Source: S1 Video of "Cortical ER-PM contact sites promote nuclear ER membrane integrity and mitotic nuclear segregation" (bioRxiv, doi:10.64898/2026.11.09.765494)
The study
The authors use yeast "Δ-s-tether" cells (strain CBY5838), which lack seven proteins that tether the cortical ER to the plasma membrane, and ask what the tethers do for the nuclear envelope and for nuclear division.

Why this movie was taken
To follow a reporter of nuclear envelope integrity in living, growing Δ-s-tether cells. The cells express GFP-cGAS (shown in grey) from a plasmid with the ACT1 promoter. GFP-cGAS is normally diffuse in the cytoplasm; it binds double-stranded DNA and becomes bright in the nucleus or at its edge if it gains access to nuclear DNA. Single panel, Airyscan super-resolution confocal, 30°C; 11 z-sections through 9 µm were taken, but whether a projection or one plane is shown is not stated. Six images 15 min apart (the legend says 1.5 h in total), so several movie frames repeat each image. No scale bar or clock is visible in the two frames checked.

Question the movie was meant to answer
Does the distribution of GFP-cGAS in these cells change over time, and if so, at what stage of the cell cycle?

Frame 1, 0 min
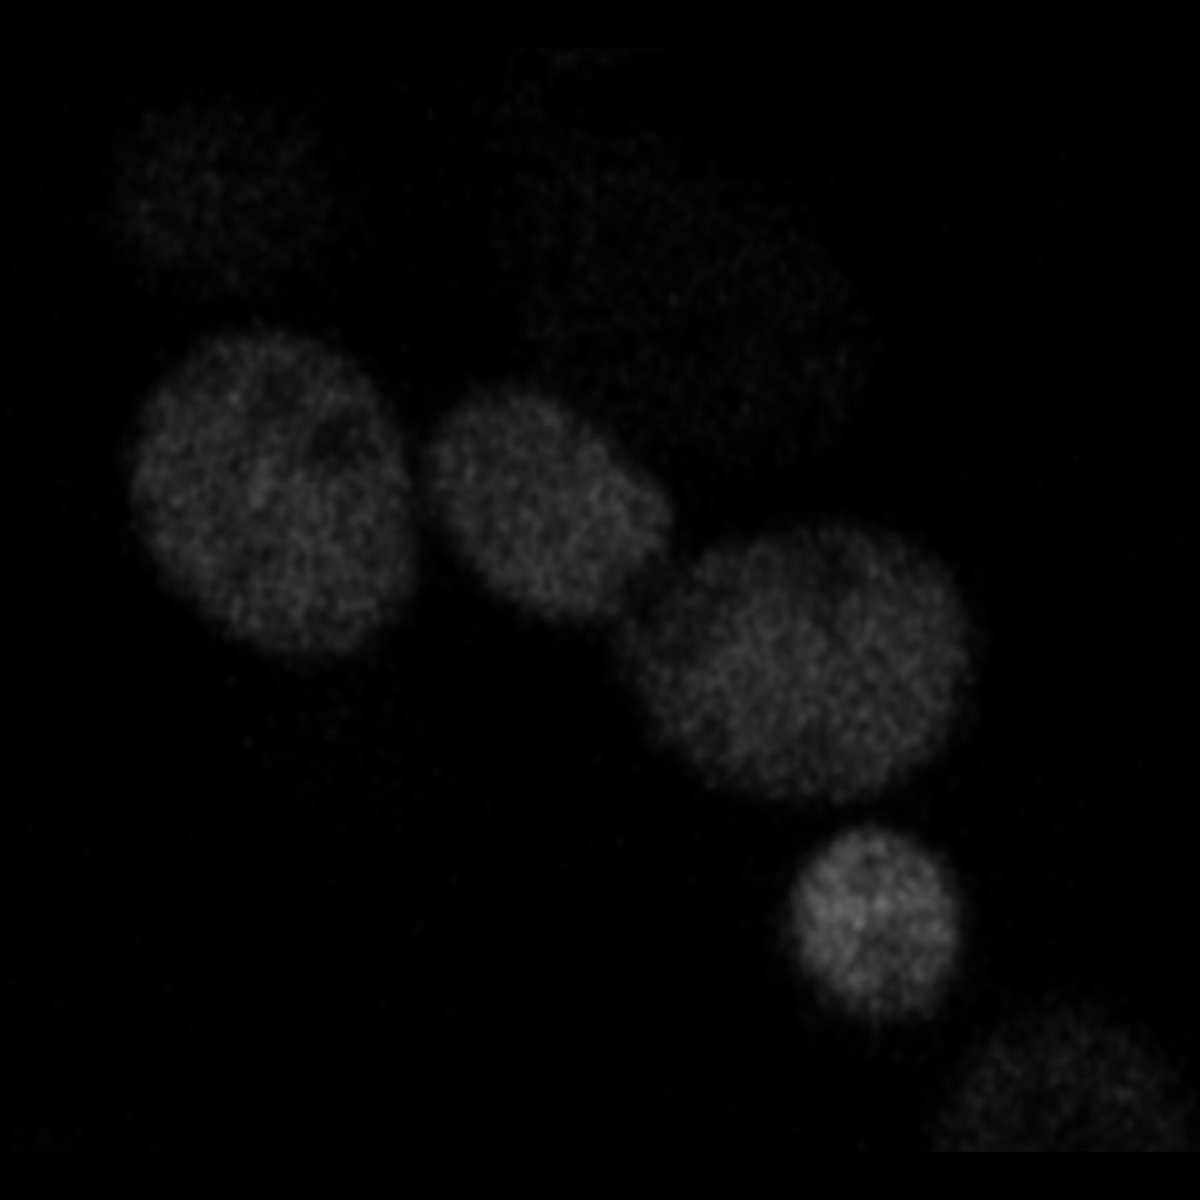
Budding yeast divides by closed mitosis: the nuclear envelope stays sealed while the nucleus elongates through the bud neck and is pulled into two. That envelope is continuous with the ER, and in normal cells much of the ER is pinned beneath the plasma membrane by tether proteins. These Δ-s-tether cells lack seven of them, so the experiment asks whether losing that anchorage leaves the nuclear envelope liable to leak, and when in the cycle. GFP-cGAS is the leak detector: cytosolic while the envelope keeps it from chromatin, concentrated on DNA if the barrier fails.

At the start, the reporter is spread through the cytoplasm of every clearly expressing cell, with no bright nuclear patch or rim, so there is no sign that cGAS has reached nuclear DNA. The darker patch in the large cell at the far left is probably a vacuole, though an excluded nucleus is possible; overlap in depth could hide nuclear exclusion elsewhere. The small round cell is brighter throughout, which probably reflects more plasmid copies rather than DNA binding, while the faintest cells express little or lie out of focus. The middle cell bulges slightly at one end, perhaps an emerging bud, but without a DNA or membrane marker its cycle stage is uncertain.

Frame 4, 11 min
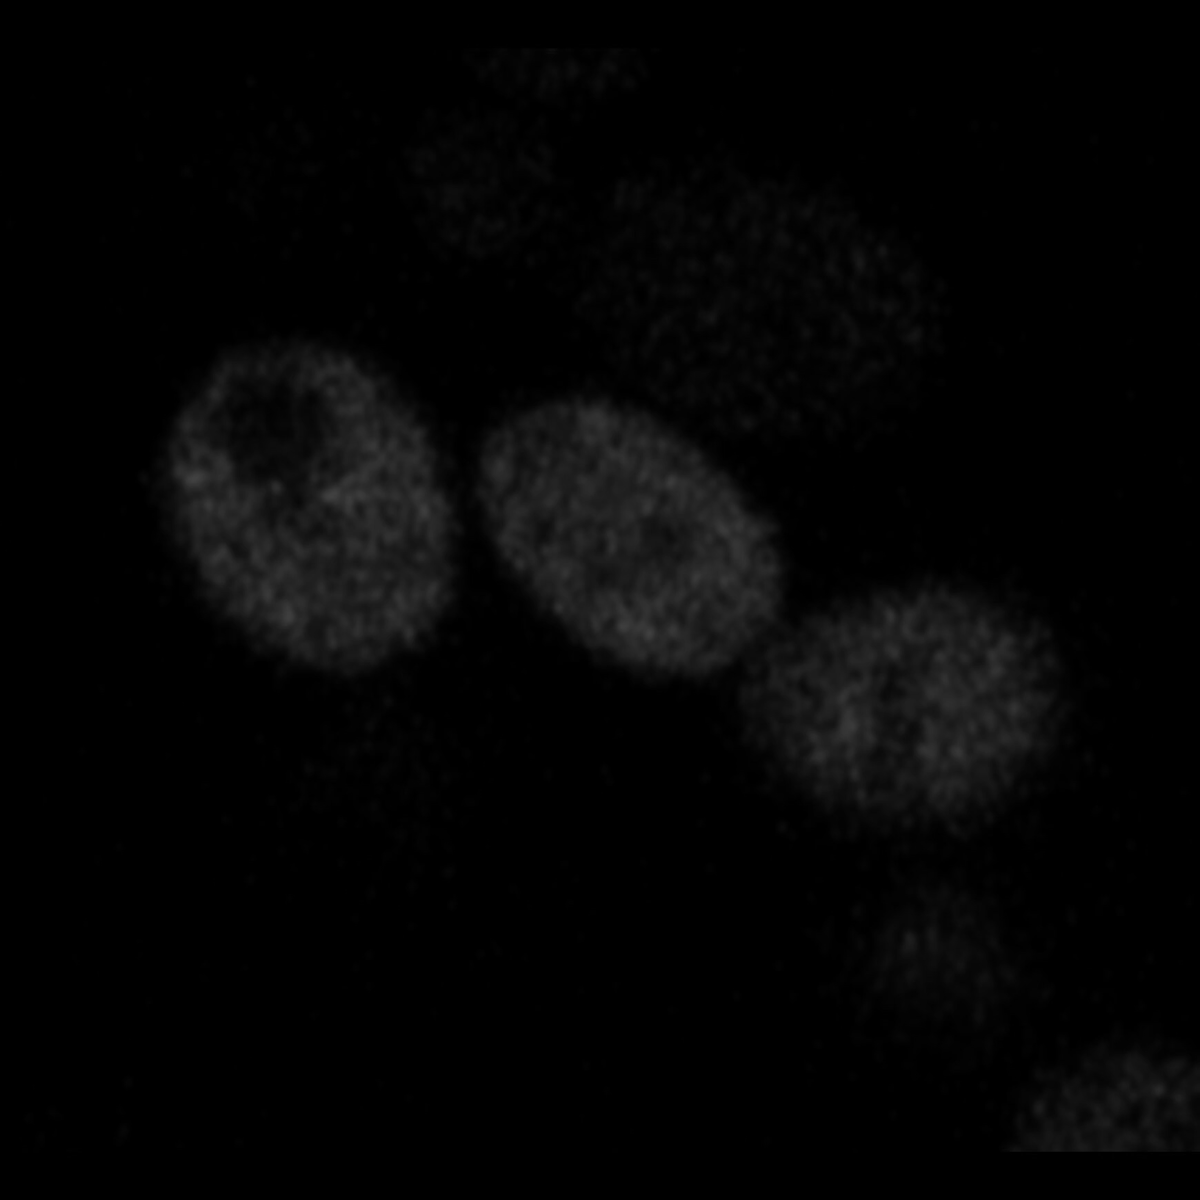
GFP-cGAS is still cytosolic in these tetherless cells. No cell has gained a bright nuclear patch or rim, so the reporter gives no sign yet that the nuclear envelope has let it reach chromatin.

The apparent changes mostly fit a different depth through the same cells. The small, brightly expressing cell has nearly vanished while its neighbours keep their signal, which suggests it left the focal plane rather than degraded its reporter. The middle cell looks much wider, too large a gain for growth in one imaging interval, and its end bulge is no longer distinct, so my suggestion of an emerging bud is now weaker.

This section cuts through a large, round compartment in the far-left cell that excludes GFP-cGAS, most likely the vacuole. The middle cell has a fainter, dimmer centre that could be a nucleus still keeping the reporter out, or a small vacuole; without a nuclear marker I cannot tell.

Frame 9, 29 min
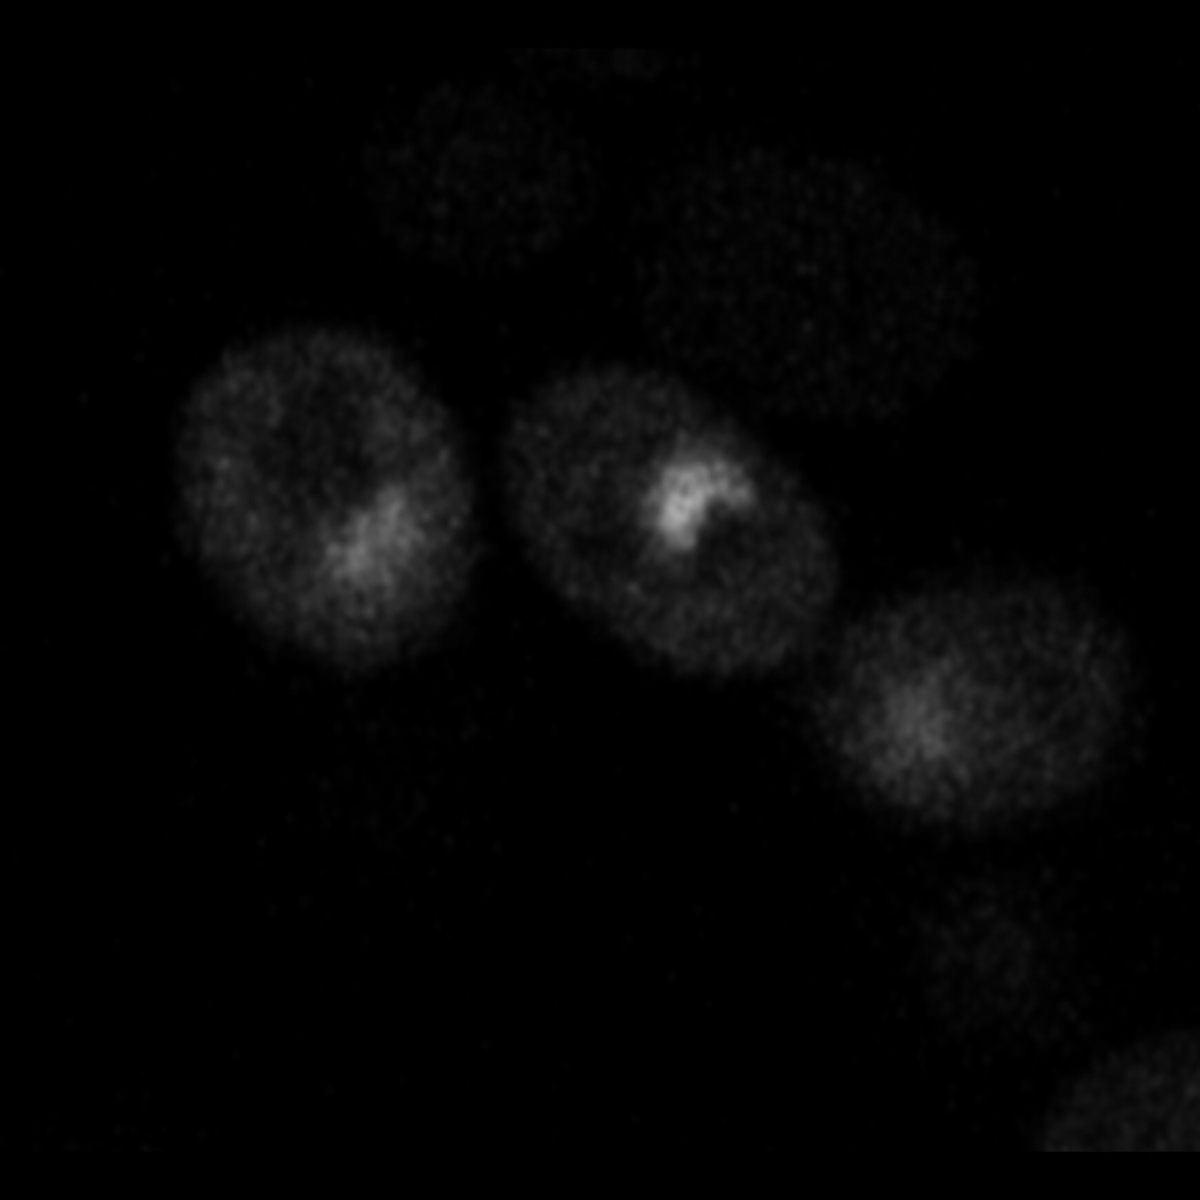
GFP-cGAS has now concentrated inside three neighbouring cells, most likely by crossing a leaking nuclear envelope and binding chromatin. The middle cell shows it best, with a dense, bent patch and a dimmer cytoplasm than before. This suggests that existing reporter moved onto DNA, although bleaching could add to the dimming and a shift in depth could have brought the nucleus into view. The far-left cell has a weaker patch beside its probable vacuole, and the right-hand cell a diffuse one, perhaps because less reporter has bound or the nucleus lies out of focus.

The middle cell's patch curves around a dark hollow near its earlier dim centre, so that centre now looks more like a vacuole indenting the nucleus than the nucleus itself.

None of the three has a clear bud or a nucleus stretched through a neck, so the cell-cycle stage remains open. Near-simultaneous onset could also reflect a shared stress, such as imaging light.

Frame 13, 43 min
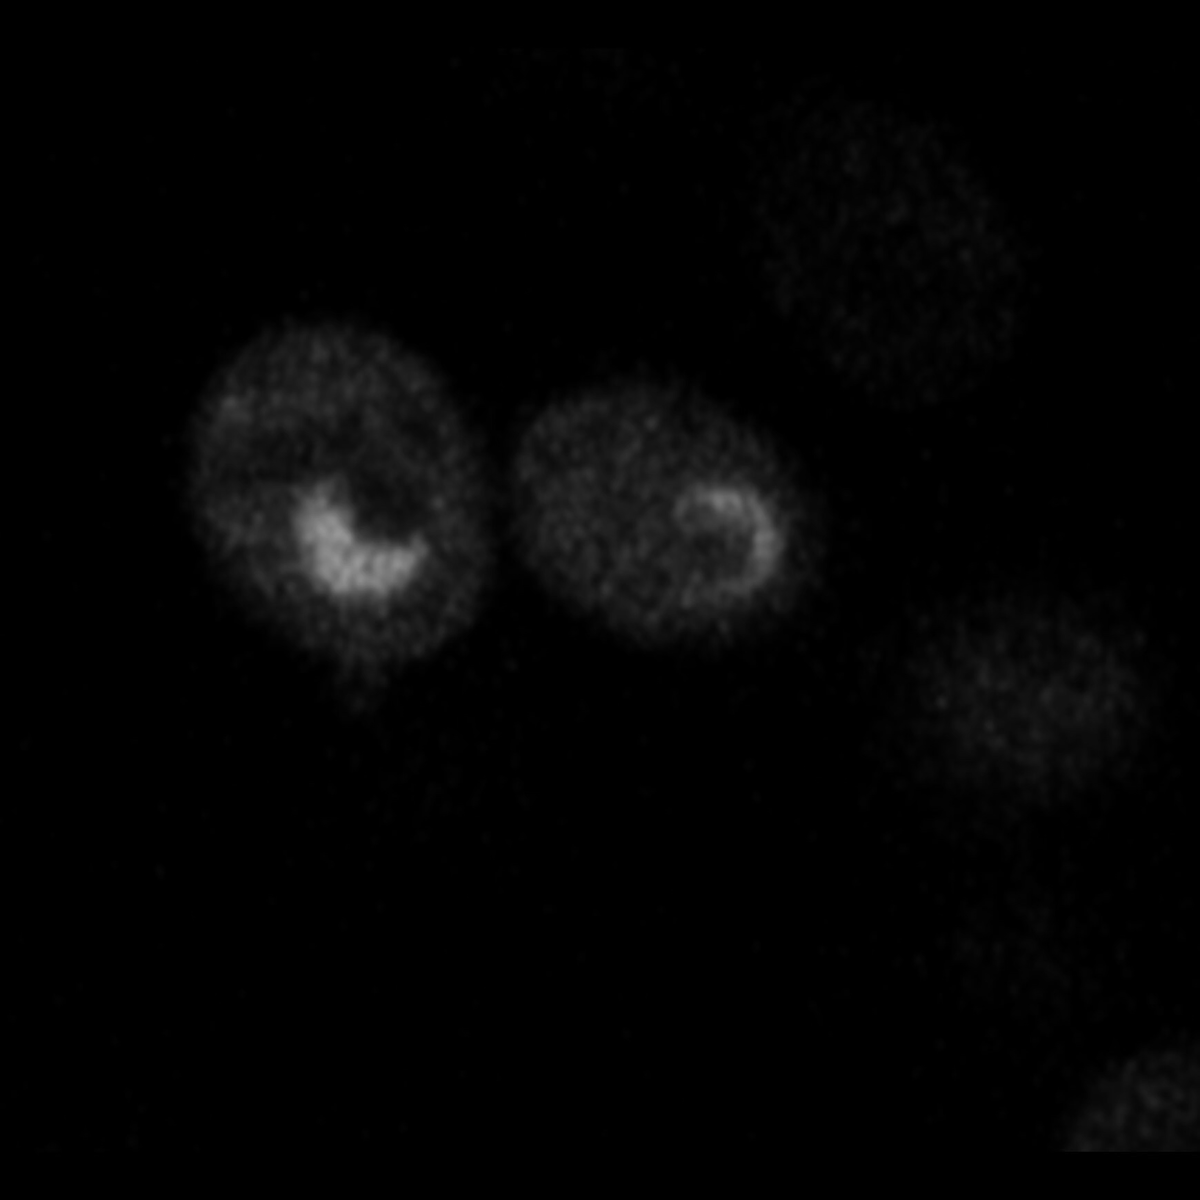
GFP-cGAS is now much denser on what is probably nuclear DNA in the far-left cell: its weak patch has become a sharp-edged cup holding about twice the excess signal it had at 29 min. The surrounding cytoplasm is no dimmer than at 29 min, so this step does not show further transfer from cytoplasm to chromatin. Better focus on the nucleus, or reporter drawn from outside this section, could account for the gain. The cup hugs a hollow about half as bright as the cytoplasm, most likely the vacuole pressing into the nucleus.

The middle cell keeps its nuclear signal, but as a thinner, dimmer arc near one end, with less than half the excess signal, while its cytoplasm has brightened by about a quarter. Some reporter could have returned to the cytoplasm, but the cell's outline is also smaller, so a different depth may explain the change; it need not mean that cGAS has left or the envelope resealed. The space inside the arc is nearly as bright as the cytoplasm, which suits a less labelled nuclear interior with reporter along the edge, though a nucleus stretched around a vacuole could also look this way. The right-hand cell has faded as a whole and lost its patch, so it says little about repair.

A faint nub on the far-left cell, near the cup, could be a new bud, hinting at an early budded stage. No nucleus is visibly passing through a neck.

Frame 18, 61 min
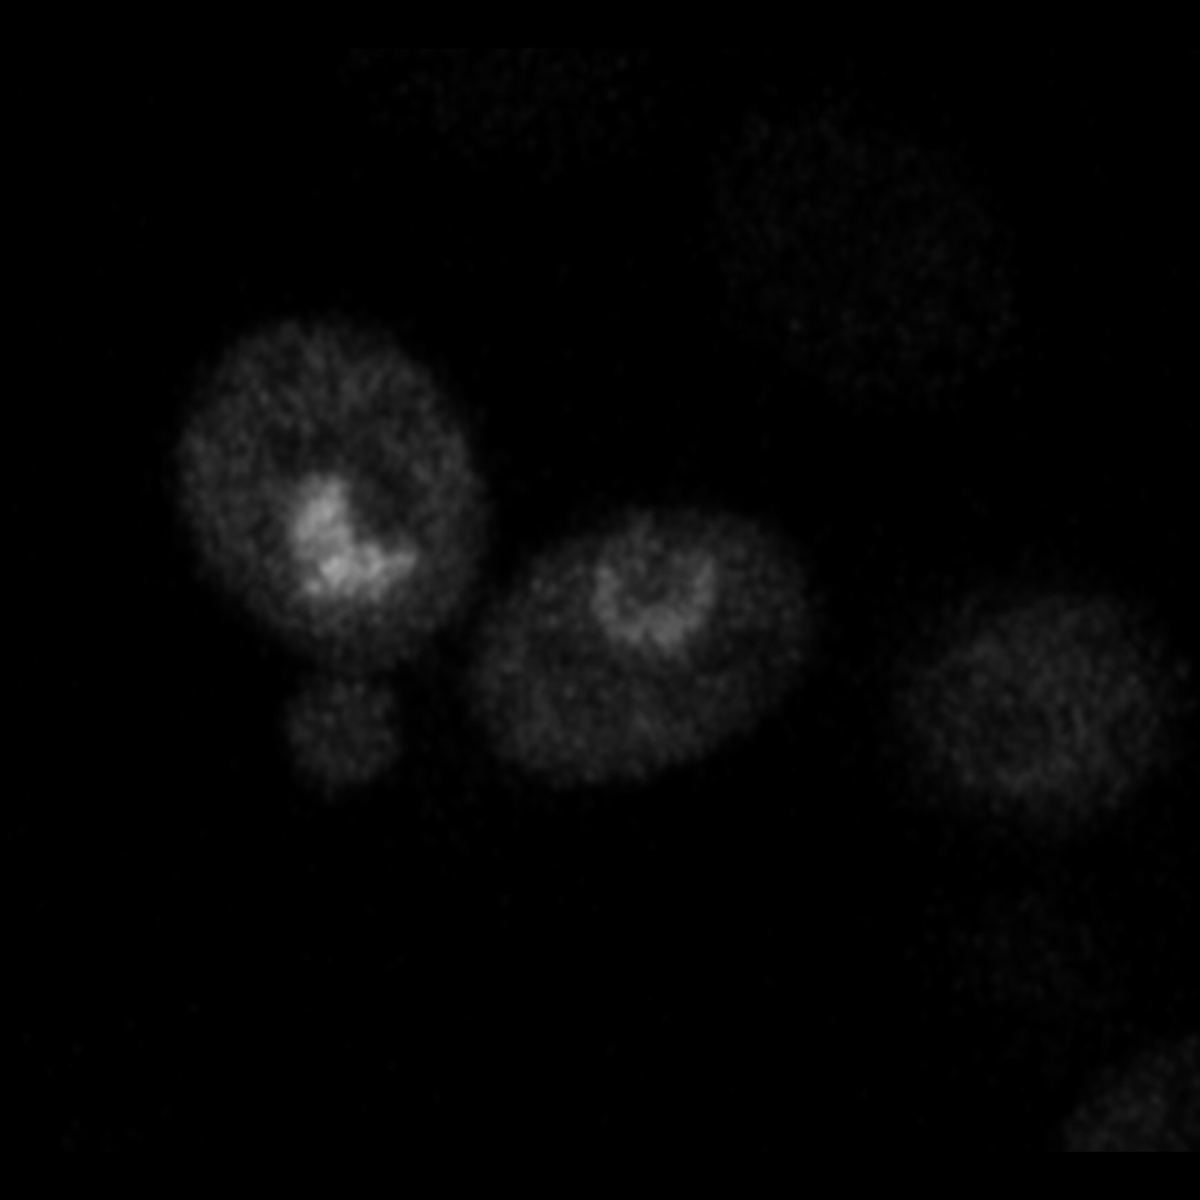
The far-left cell is now clearly budding: the nub has grown into a small, round bud, placing the cell probably in S phase or G2. The nuclear patch, still bent around the probable vacuole, lies in the mother, and the bud contains only diffuse cytosolic reporter. GFP-cGAS was therefore concentrated in this cell before the bud was obvious and before any visible nuclear passage through the neck. That argues against stretching in the coming division as the trigger here, although the earlier nuclei may have been missed by depth.

The cell's nuclear excess has stopped rising: it matches that at 43 min, while the cytoplasm is somewhat brighter. Entry may have ended, or binding may have reached a balance; one section cannot say which, and persistent signal cannot distinguish continued leakage from cGAS trapped on DNA after resealing.

The middle cell has shifted and turned, and its signal is now an open ring about as wide as a yeast nucleus. Its rim is about twice as bright as the cytoplasm and its centre still roughly 1.4 times as bright. That centre is not dark, as a vacuole should be, so reporter held along the edge of a more weakly labelled nucleus is the better reading; blur from a nucleus wrapped around a small vacuole remains possible.

The right-hand cell is brighter but diffuse, without a patch.

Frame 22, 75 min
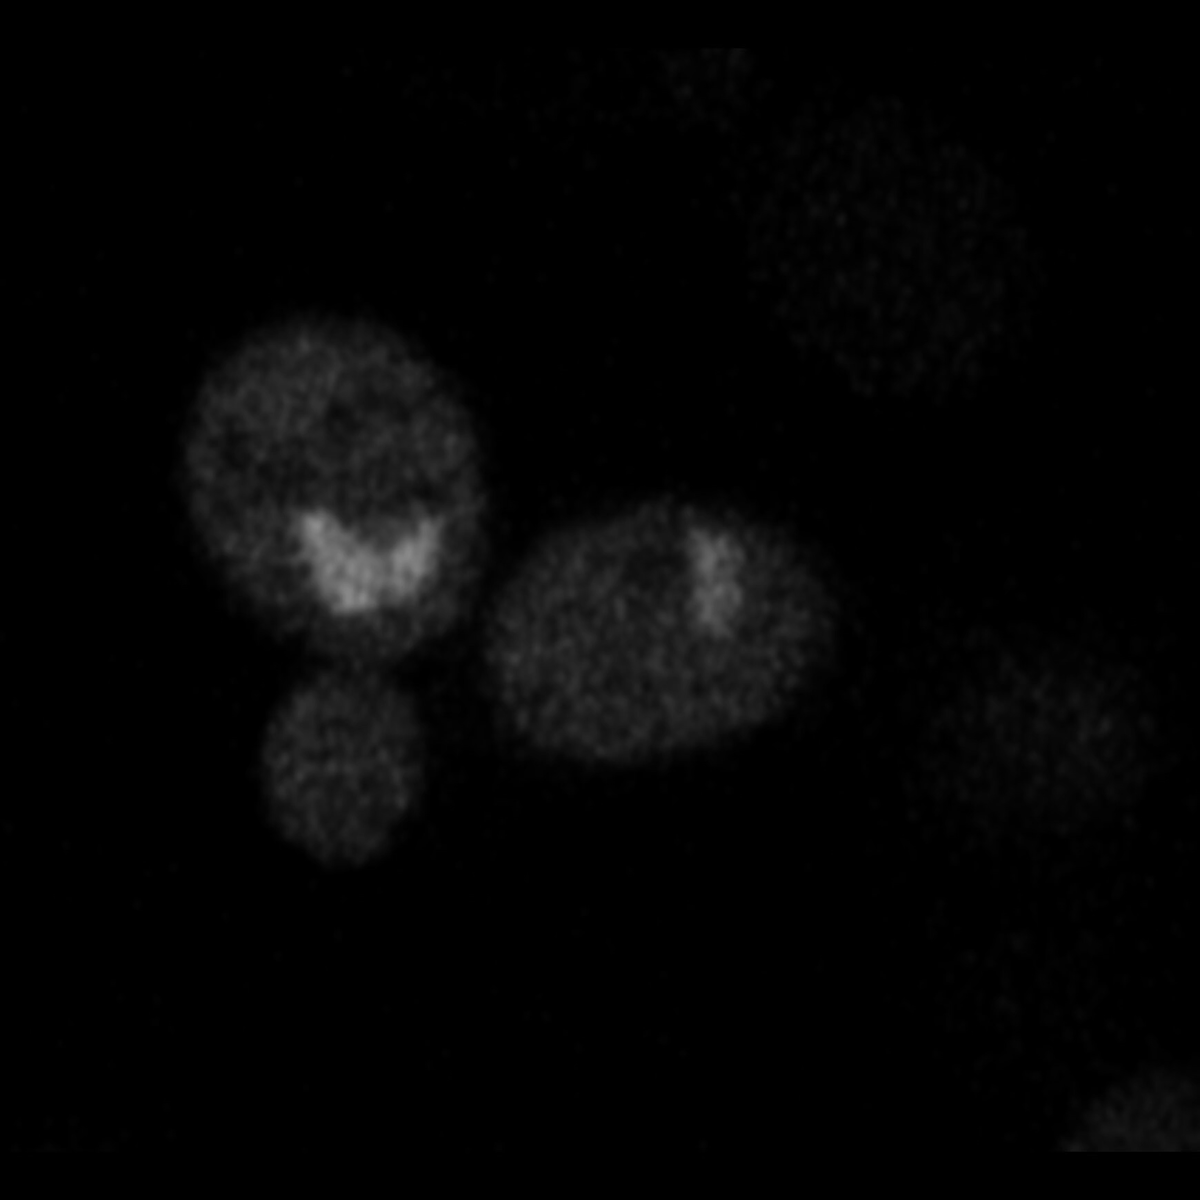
The far-left cell keeps growing despite its apparently breached nuclear envelope: its bud has enlarged greatly since 61 min while the mother has barely changed size, as expected when secretion is directed into the bud. With GFP-cGAS nuclear throughout, the suspected leak has not stopped the cell cycle at bud emergence or early bud growth.

The nucleus is still in the mother. Its reporter forms a more even cup, convex toward the neck and slightly nearer to it, and the bud holds only diffuse reporter. The cell has therefore probably not reached anaphase; nuclear movement toward the neck is possible, but a slight tilt would look similar.

The middle cell still shows no bud. Its ring is now a short bar beside a dark hollow, which weakens my case for reporter confined to the nuclear edge and favours a nucleus pressed against a vacuole, although a different section through the ring could also give a bar. The right-hand cell has dimmed as a whole, probably by leaving focus.

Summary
Budding yeast keeps its nuclear envelope closed throughout division, so cytosolic GFP-cGAS should stay off chromatin unless that barrier fails. In these Δ-s-tether cells, which have lost seven ER–plasma membrane tethers, the reporter was diffuse at 0 and 11 min. By 29 min it had concentrated inside three neighbouring cells, most likely by entering leaky nuclei and binding DNA. Their cytoplasm dimmed in the same step, by about a third in the middle cell, while a faint neighbour dimmed only about a tenth; this favours movement of existing reporter over bleaching alone, although focus could contribute. The far-left cell's patch then about doubled to a dense cup beside a probable vacuole (43 min), with no further loss from its cytoplasm, and stayed level to 75 min. A faint nub at 43 min became a clear bud by 61 min and a much larger one by 75 min, while the reporter-filled nucleus stayed in the mother. The middle cell kept a weaker signal as an arc, ring, then bar, with no visible bud. The right-hand cell's patch was not seen again, probably because of focus. No nucleus visibly entered a bud, and no cell divided.

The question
The movie partly answers it. GFP-cGAS clearly changes distribution: it is diffuse at 0 and 11 min, concentrated by 29 min, and remains so in two cells through 75 min. The stage is less certain. In the far-left cell, concentration preceded an obvious bud (29, 43 and 61 min), suggesting late G1 or early S phase and arguing against stretching in the coming anaphase as the trigger. The middle cell, without a visible bud, may be in G1. Uncertain depth could hide earlier nuclear signal or small buds: no nucleus could be recognised with confidence at 0 or 11 min, and there is no nuclear or cycle marker. Only two cells are followable, with no wild-type control for this reporter, so the movie cannot attribute the change to tether loss.

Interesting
1. The reporter bends around or lies beside a dark hollow, probably a vacuole, in the middle cell (29 and 75 min) and the far-left cell (43 and 61 min). In yeast arrested in mitosis, the vacuole is known to reshape the nucleus (PMC9375157); here it may strain the envelope, which is a guess. The middle cell's arc and ring (43 and 61 min) do not enclose a dark space, so there the reporter may line the nuclear edge or avoid a reporter-poor region. Confidence is moderate. Vacuole, nucleolar and envelope markers in complete z-stacks would tell.

2. The far-left cell's bud grows strongly between 43 and 75 min while its nuclear cGAS stays level. A suspected leak therefore need not block bud emergence or polarised growth; I am fairly sure of the growth, less of the leak. The level signal could mean resealing or a binding balance. Whether mitosis is delayed is unknown, since yeast nuclei normally enter buds only near their full size (PMC8627559). Longer movies with spindle and histone markers, compared with wild type, would show this, as would an independent nuclear-import reporter.

3. Three neighbours gained signal within the same imaging interval (11–29 min). They may share a stress, such as imaging light, rather than a cycle stage. Confidence is low, given so few cells and possible focus changes. Varying light dose and using synchronised cells or a DNA-binding-dead cGAS would help.

